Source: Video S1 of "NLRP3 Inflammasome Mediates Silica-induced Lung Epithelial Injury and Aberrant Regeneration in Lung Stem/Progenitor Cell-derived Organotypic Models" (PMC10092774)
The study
The authors grow lung stem/progenitor cells from neonatal C57BL/6 mice as flat air-liquid interface (ALI) cultures or as 3D organoids, and test how silica particles, with or without the NLRP3 inhibitor MCC950, affect the epithelium.

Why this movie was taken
It is part of the basic description of the 2D ALI model, in which dissociated cells on a porous insert are fed from below and exposed to air above to form an airway-like epithelium. The culture was filmed on day 28 after air exposure to examine the cilia on its surface. Treatment is not stated; it is probably an untreated culture. This is transmitted-light imaging at 400× (40× objective), with no fluorescent marker described, so the yellow-brown tint is not a label. Single panel, 250 frames; no printed clock or scale bar, and the real frame interval is not given.

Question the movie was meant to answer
What, if anything, moves at the surface of the differentiated culture, where, and in what manner?

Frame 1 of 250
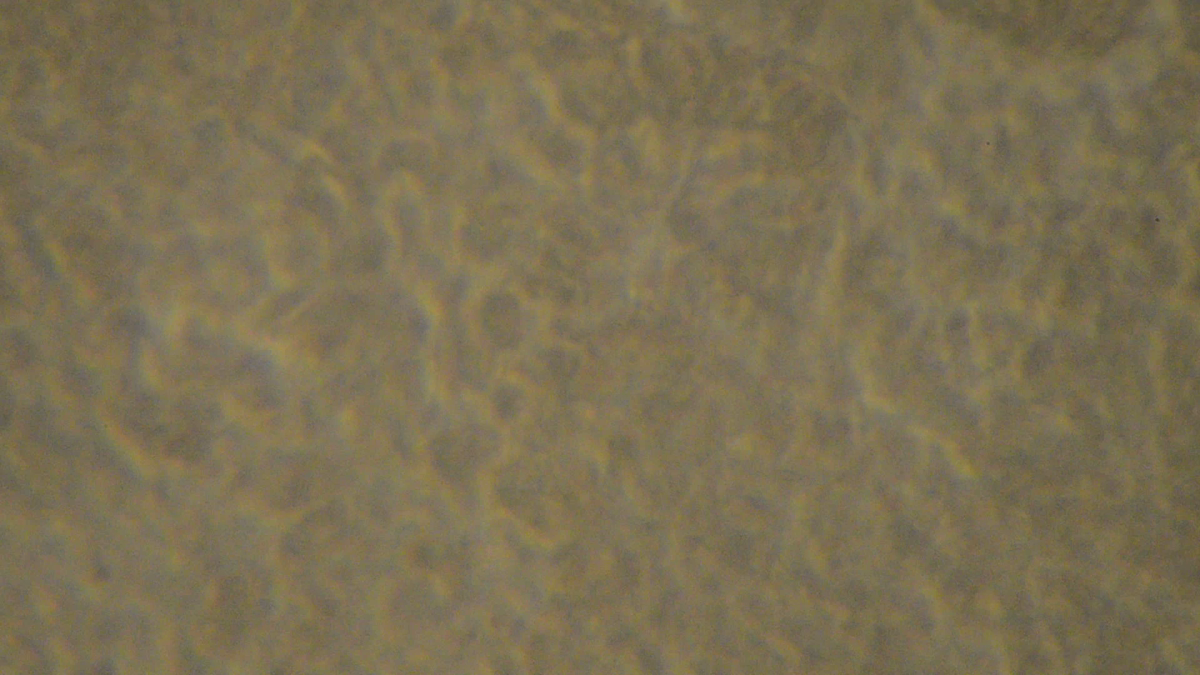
By day 28 at air-liquid interface, the mouse lung progenitor cells have built a continuous epithelium on their porous insert: rounded and polygonal cell outlines pack edge to edge across the field, with no open gap that I can identify. Contrast here comes only from refraction at cell borders and surface relief, so cell types cannot be assigned. In comparable airway cultures, basal or other progenitors fed from below give rise to secretory and multiciliated cells once their apical side meets air. Each multiciliated cell carries many motile cilia, whose axonemal dyneins use ATP to slide microtubule doublets and bend the shaft, typically around ten or more times per second; coordinated strokes move mucus and trapped particles, the clearance that inhaled silica would challenge.

The movie asks whether this surface has acquired that activity, and whether it is confined to certain cells. The uneven, blurred relief, with some ridge-like bright borders and several rounded cells or domes, suggests that the layer is not flat, probably from folding or stratification, so only part of it lies in focus. Individual cilia are not resolved, and one still image cannot show beating. Ciliated cells would be revealed by rapid, repeated local flicker against neighbours that stay fixed.

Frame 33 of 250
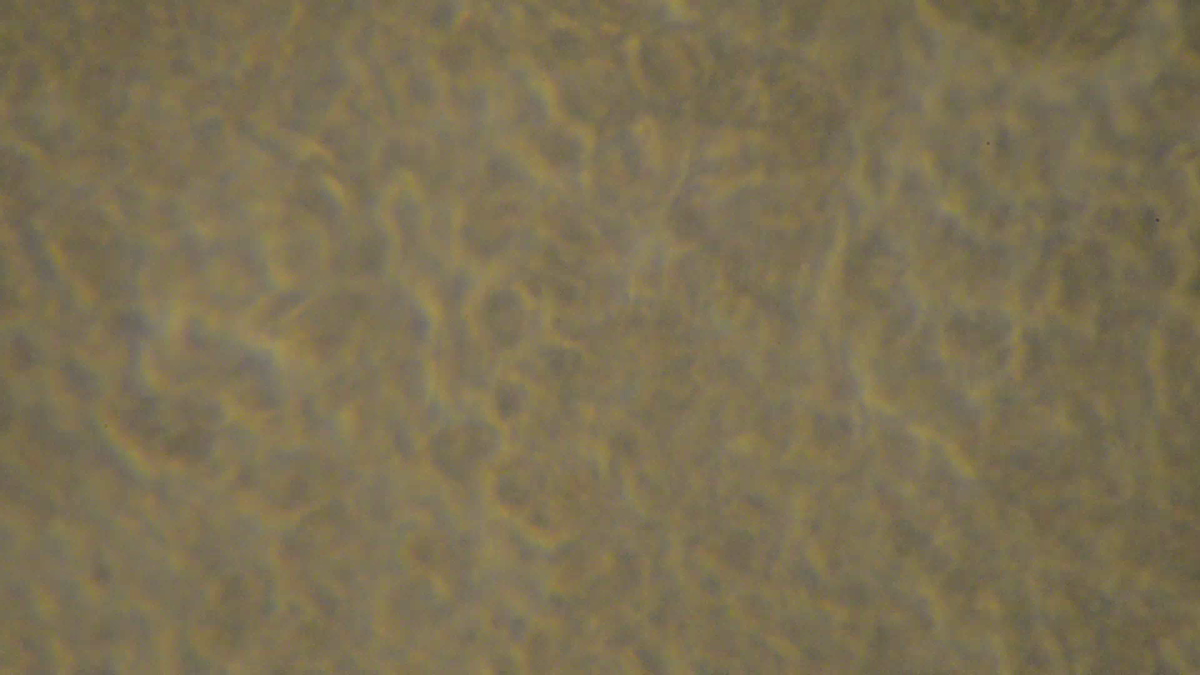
The surface is already moving in two ways over an epithelium that holds still: a rapid flicker and a slow carriage of material. At a curved border on the edge of a quiet island of cells, brightness alternates on nearly every other frame from frame 8 on, far more strongly than along the fixed long ridge. (The first seven frames are essentially one repeated image.) A rapid, repeated change confined to one spot is what a tuft of beating cilia should produce, although no single cilium is resolved.

Beside the long ridge, a patch about as wide as a few small cell outlines begins to turn clockwise. Its bright strokes rearrange, fastest near the end, and leave a rounded, darker profile. The ring-shaped profile in the centre also shifts slightly, with the small round one below it, while the ridge and the island stay within measurement error. Drift of the culture or the microscope is therefore excluded. The moving profiles are probably mucus or shed cells pushed by cilia rather than cells crawling within the layer.

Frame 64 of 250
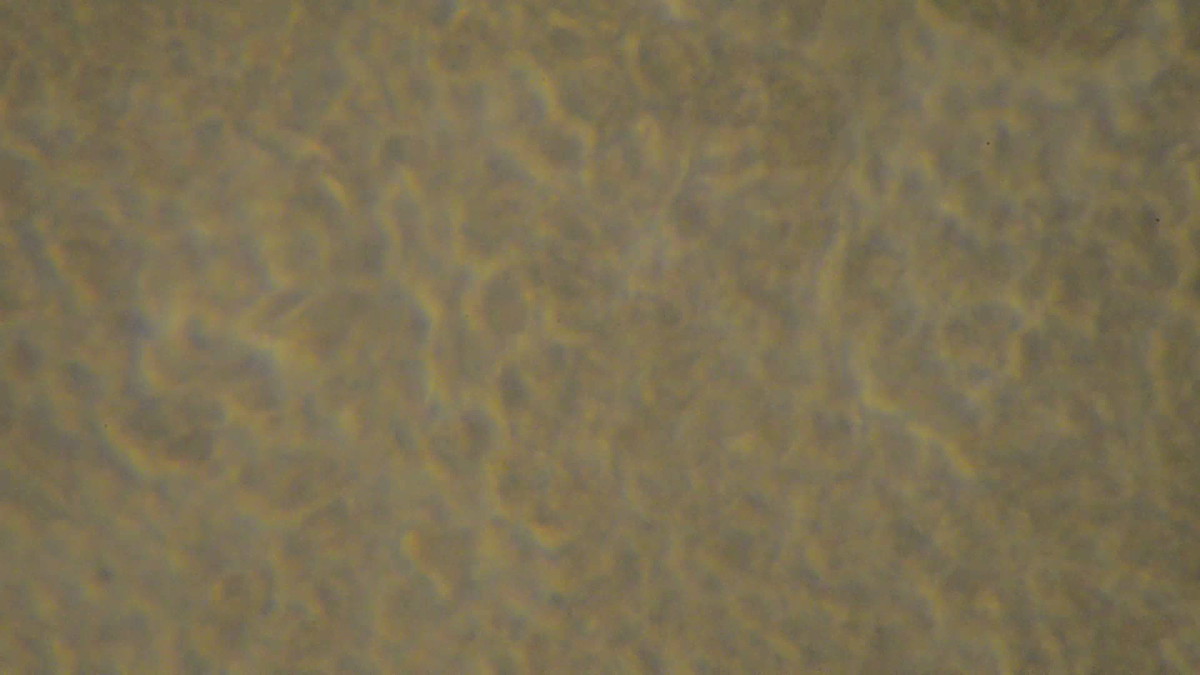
The central rounded profiles are being carried together past a stationary part of the epithelium. The ring-shaped one advances by about a tenth of its width and the small round one below it keeps pace, both sliding along the border of the quiet island while that border stays put. Their changing rims and shading fit bodies passing over fixed relief that bends light differently from place to place. They are probably mucus globules or shed cells held in a mucus film; nothing here labels mucus.

Beside the long ridge, the patch goes on turning in place. Its two-lobed dark interior is most distinct around frames 38 to 44, then thins as part of the dark material moves round the rim, leaving a more open ring. The motion follows one direction round the patch, so it is a local gyration rather than random agitation or a change of focus. Cilia arranged around a small centre could drive this, but the patch itself shows no clear rapid flicker that would locate them.

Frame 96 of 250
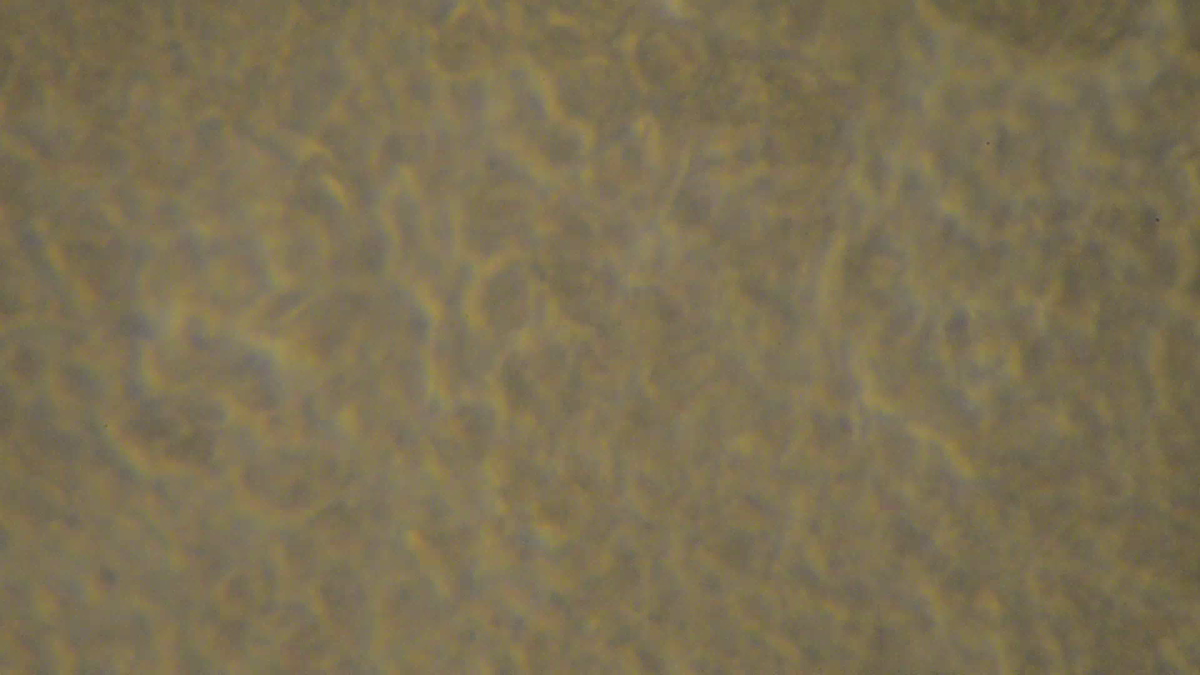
The small patch beside the ridge behaves as a miniature vortex. A dark crescent sweeps clockwise round its rim, with brighter material ahead of it, and the turning is quickest around frames 68 to 90. The ridge a short distance away does not move. Material in this patch is therefore trapped on a closed path rather than cleared.

The central profiles travel on at a steady pace. The small round one loses its bright rim as it moves, while the larger ring keeps a clear border; travel explains the altered rims better than a cycle of the cells themselves. Beyond the island, a small rounded profile now flickers strongly, alternating roughly every second frame. Its neighbours on the fixed epithelium do not, so the flicker is local. It probably marks beating cilia touching that spot or the body lying over it. Cilia of this kind would supply the force for both slow movements, but the direction of their stroke cannot be read.

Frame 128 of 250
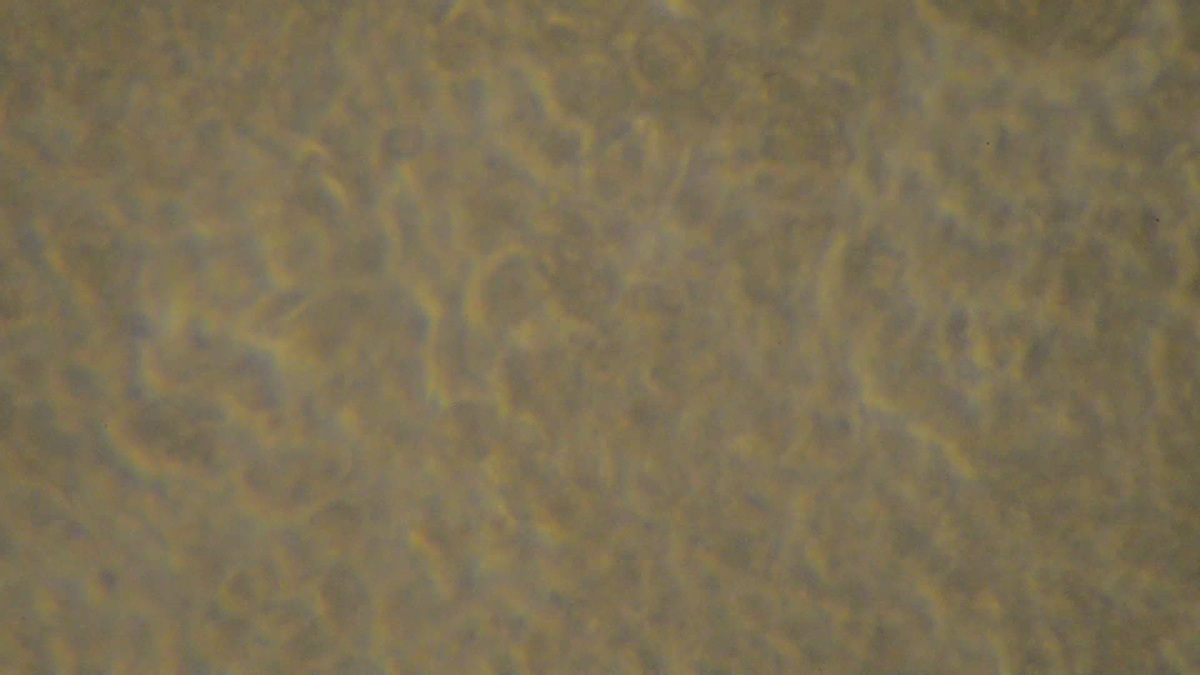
The vortex beside the ridge closes a full turn. By frame 128 its short bright and dark streaks resemble those of the first moving frames, and the dark and bright features have reached this state by going round clockwise. Its returns are thus recirculation of the same material, which stays over one spot.

In the centre, the ring-shaped profile keeps moving past the island's fixed border. The bright junction beneath it now wobbles strongly, reversing in brightness on nearly every second frame, while equally sharp contrast along the long ridge shows no such rhythm. The carried body is probably being struck or shaken by cilia below its edge. This gives two time scales in one place: a rapid beat and a slow net advance built from many beats. A rounded neighbour beside the ring emerges in the mottled area as the shared material slides along. Cilia are still not resolved singly, and the beat can be seen only where something refractile lies above it.

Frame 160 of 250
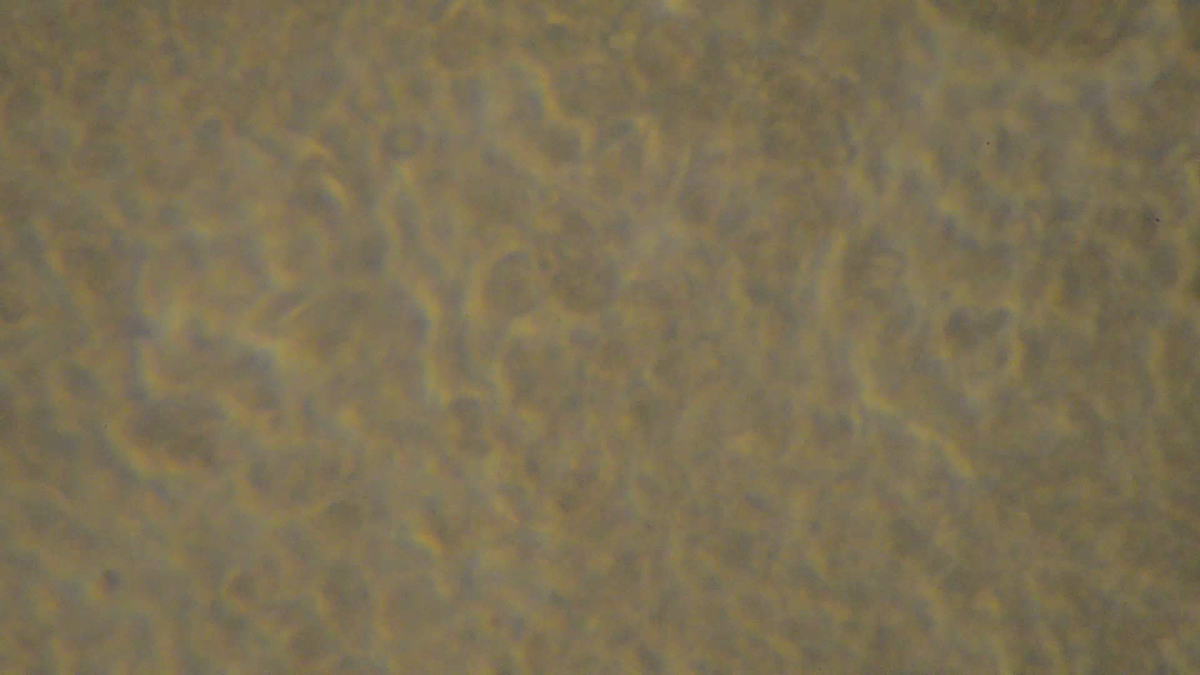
The vortex beside the ridge starts another turn and repeats the first closely. Its streaks thin out, then around frames 146 to 152 the material swings rapidly clockwise and the rounded, two-lobed dark profile returns. Frame 152 is the nearest match to frame 33, so one turn takes a little under 120 frames. Uneven speed within a turn suggests that the material is lumpy or off centre, or that the ciliary push varies round the path.

Beside the central ring, the rounded neighbour becomes distinct, and the two go on moving together along the still border of the island. The junction under the ring still flickers rapidly at first and then quiets. Since its position has advanced, the decline may mean that the refractile edge has passed over the active cilia rather than that the cilia have stopped. In human bronchial cultures, circularly ordered ciliary beats generate swirls as small as a few ciliated cells across (PMC5799192); such an arrangement probably drives this patch, though its cilia are not seen.

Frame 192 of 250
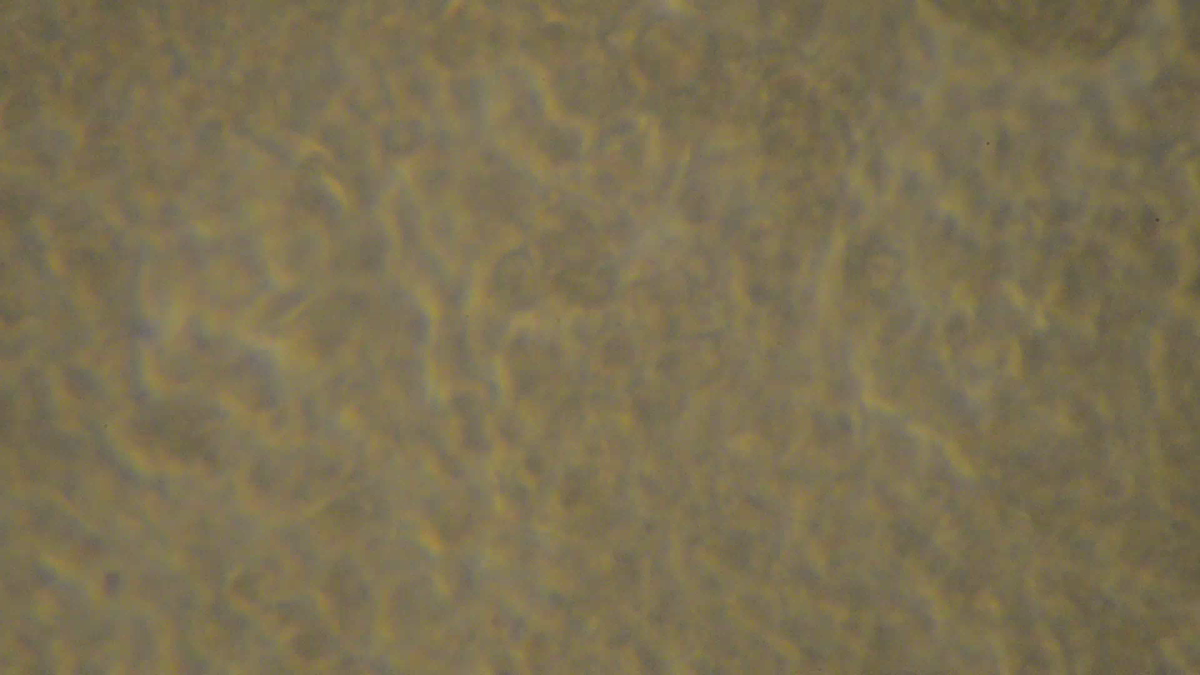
The vortex beside the ridge continues through its second turn in the same order as the first: the dark interior fades, the open rim follows, and bright strokes then appear along the upper edge. Frame 176 closely matches frame 64. The small ring-like cell between the ridge and the patch keeps its place and form, which confines the motion to the patch and argues against a tilt or focus shift of the layer.

The central profiles still slide past the island, and the ring's outline softens as its interior becomes mottled. On the far side of the same island, material moves in a different direction, so that the flow bends round the still cells counterclockwise. Along a fixed groove on the island's lower flank, a rapid flicker is at its strongest, again close to one cycle every two frames. A stationary site that beats while loose material passes nearby is good evidence of ciliated cells among quieter ones, driving a curved surface current.

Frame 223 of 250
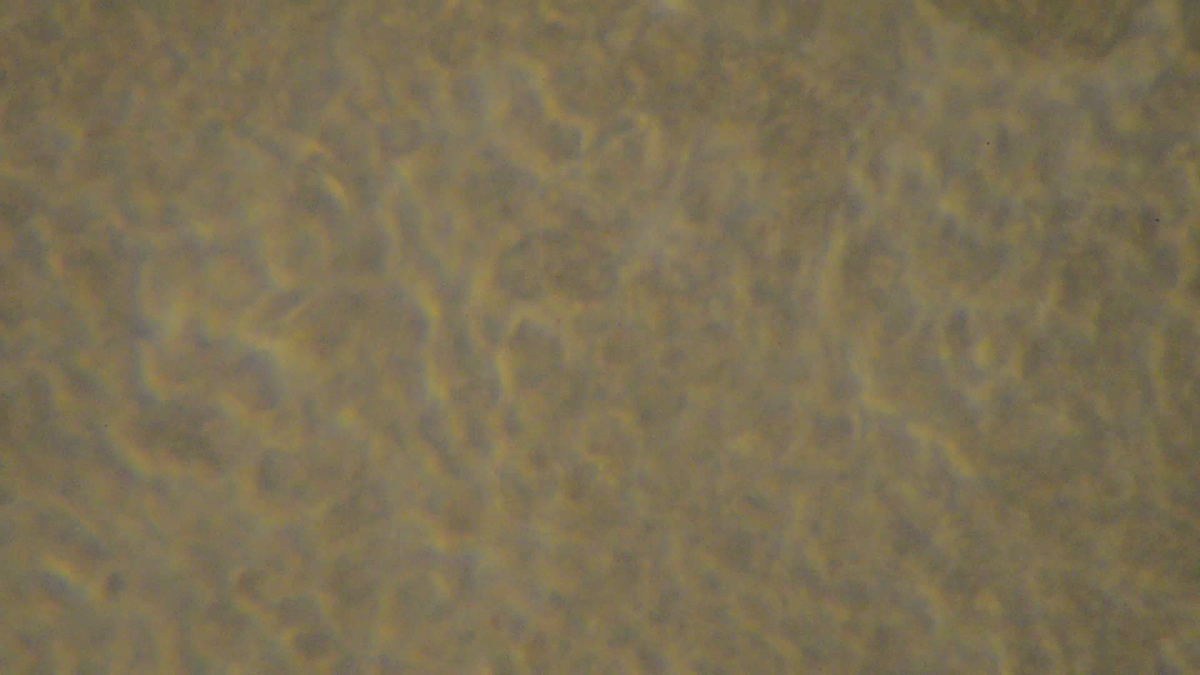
Surface material goes on circulating over a fixed epithelium. In the centre, the ring-shaped profile and its rounded neighbour advance again, while just below them an arched border sharpens over a darker interior and then largely holds. The arch may be carried material meeting a fixed junction, where the combined refraction is strong; a small change in height is also possible. The bright borders along the island do not move, so the sheet itself is not migrating.

The vortex beside the ridge repeats its earlier order, losing the strokes at its upper edge and regaining the streaked state about 113 frames after it last showed it. The small ring-like cell between ridge and patch remains in place and recognisable, so the repeat is not a general loss of focus. Rapid flicker persists at scattered sites, including the island's edge and cells near the dark margin. Because these sites lie in both moving and stationary areas, having active cilia does not by itself ensure that material above is carried.

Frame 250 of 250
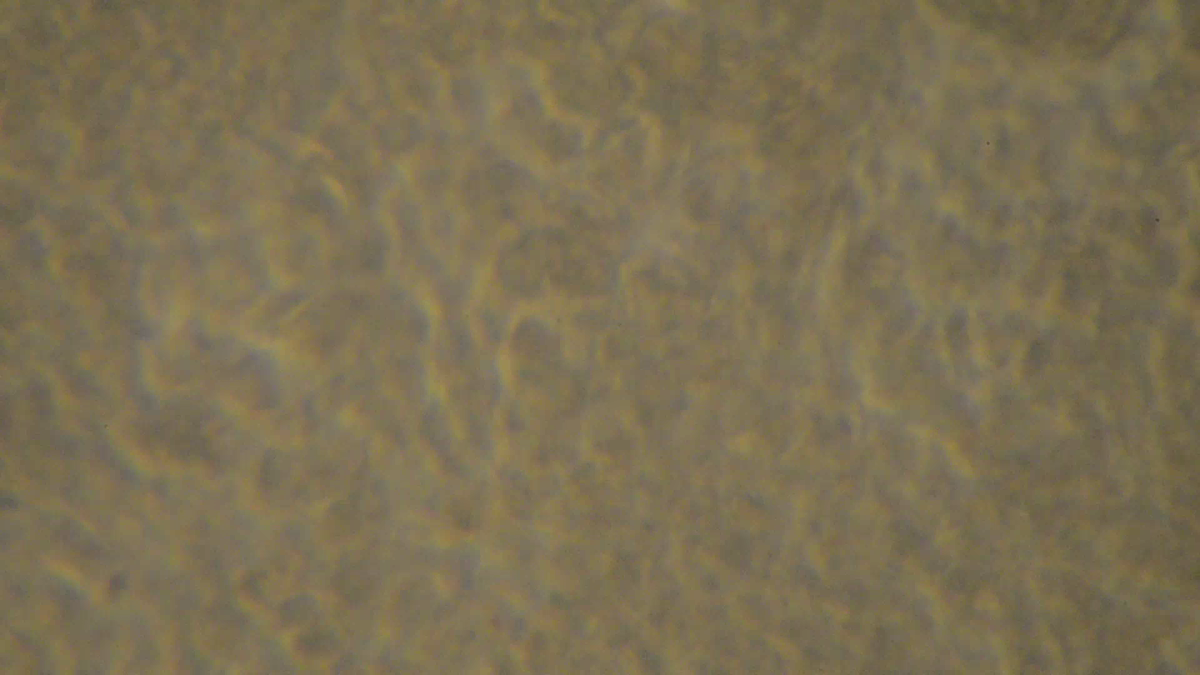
The movie ends with the epithelium still and its surface current unbroken. The vortex beside the ridge completes a second clockwise turn: the streaks near frame 245 match those of frame 128, and the ridge and the small cell next to it have not moved. The central ring-shaped profile is by now about two thirds of its own width from where it began, with the profiles around it carried in the same direction. On the other side of the island, a small dark body and the material near it also drift, following the same counterclockwise path. The arched border in the centre persists.

Multiciliated cells among quieter neighbours are the likeliest motor. Scattered sites still alternate in brightness about every second frame, and the slow, directed carriage of loose bodies is what many such strokes would yield. The movement is organised but curved or closed, so it shows local mucociliary transport rather than one-way clearance. Cilia are not resolved singly, and without a frame interval neither beats per second nor speed can be given.

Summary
By day 28, the progenitors have built an epithelium whose borders stay fixed while its surface moves on two time scales. The fast one is a flicker at scattered spots, close to one cycle every two frames, as expected from tufts of beating cilia. The slow one is carriage of loose material, probably mucus and shed cells. In the centre, a ring-shaped profile and its neighbours slide together along a still island of cells from frame 8 to 250, by about two thirds of the ring's width. Material on the other sides of the island follows, so the whole current curves counterclockwise round it.

Beside the long curved ridge, a much smaller vortex turns clockwise. It passes in order through streaks, a two-lobed dark profile, an open rim and streaks again. One turn takes roughly 112 to 128 frames, and two turns are complete by the end. The ridge and nearby cells do not move, which excludes drift of the sheet or stage.

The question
Three things move. First, small fixed sites flicker rapidly at 0.45 to 0.49 cycles per frame, including the edge of the island, a groove on its flank and cells near the dark margin; a few others are slower. Second, the rounded bodies over the centre travel steadily (frames 12, 64, 128, 192 and 248). Third, the patch beside the ridge spins in place (frames 33 and 152, or 64 and 176, show the same phase).

Ciliary beating is the likeliest cause. If the file plays in real time at 25 frames per second, which is not stated, the flicker would be about 11 to 12 beats per second, within the 15±5 Hz reported for mouse airway cultures (PMC3602288). Sampling at barely two frames per beat means that the true rate could differ. If the flicker is ciliary, the film probably lasts seconds, far too short for cells to crawl this distance. No cilium or stroke direction is resolved, and the driving cilia under the vortex are inferred.

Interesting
First, two swirls of opposite sense and very different size share one field. In human bronchial cultures, circularly ordered ciliary beats drive swirls from a few cells to a whole chamber across, and both senses can coexist (PMC5799192). I am confident of the two rotations, less so that ciliary order causes them. High-speed imaging with beads would map stroke direction against flow; blocking dynein with ciliobrevin should stop both.

Second, neighbouring flicker sites share a rate, near 0.455 cycles per frame beyond the island, 0.46 in the centre and 0.486 below the island. This may reflect coupling through the shared fluid, or similar maturity of nearby cells. My confidence is moderate, because the rates lie near the sampling limit. Filming at 100 or more frames per second would settle it.

Third, the island stays still although cilia appear to beat on its edge. It could be the quiet centre of the current, a raised fold above it, or an area free of loose mucus. My confidence in the stillness is high and in its cause low. Imaging through focus, then staining the same site for acetylated tubulin and mucin, would separate these.

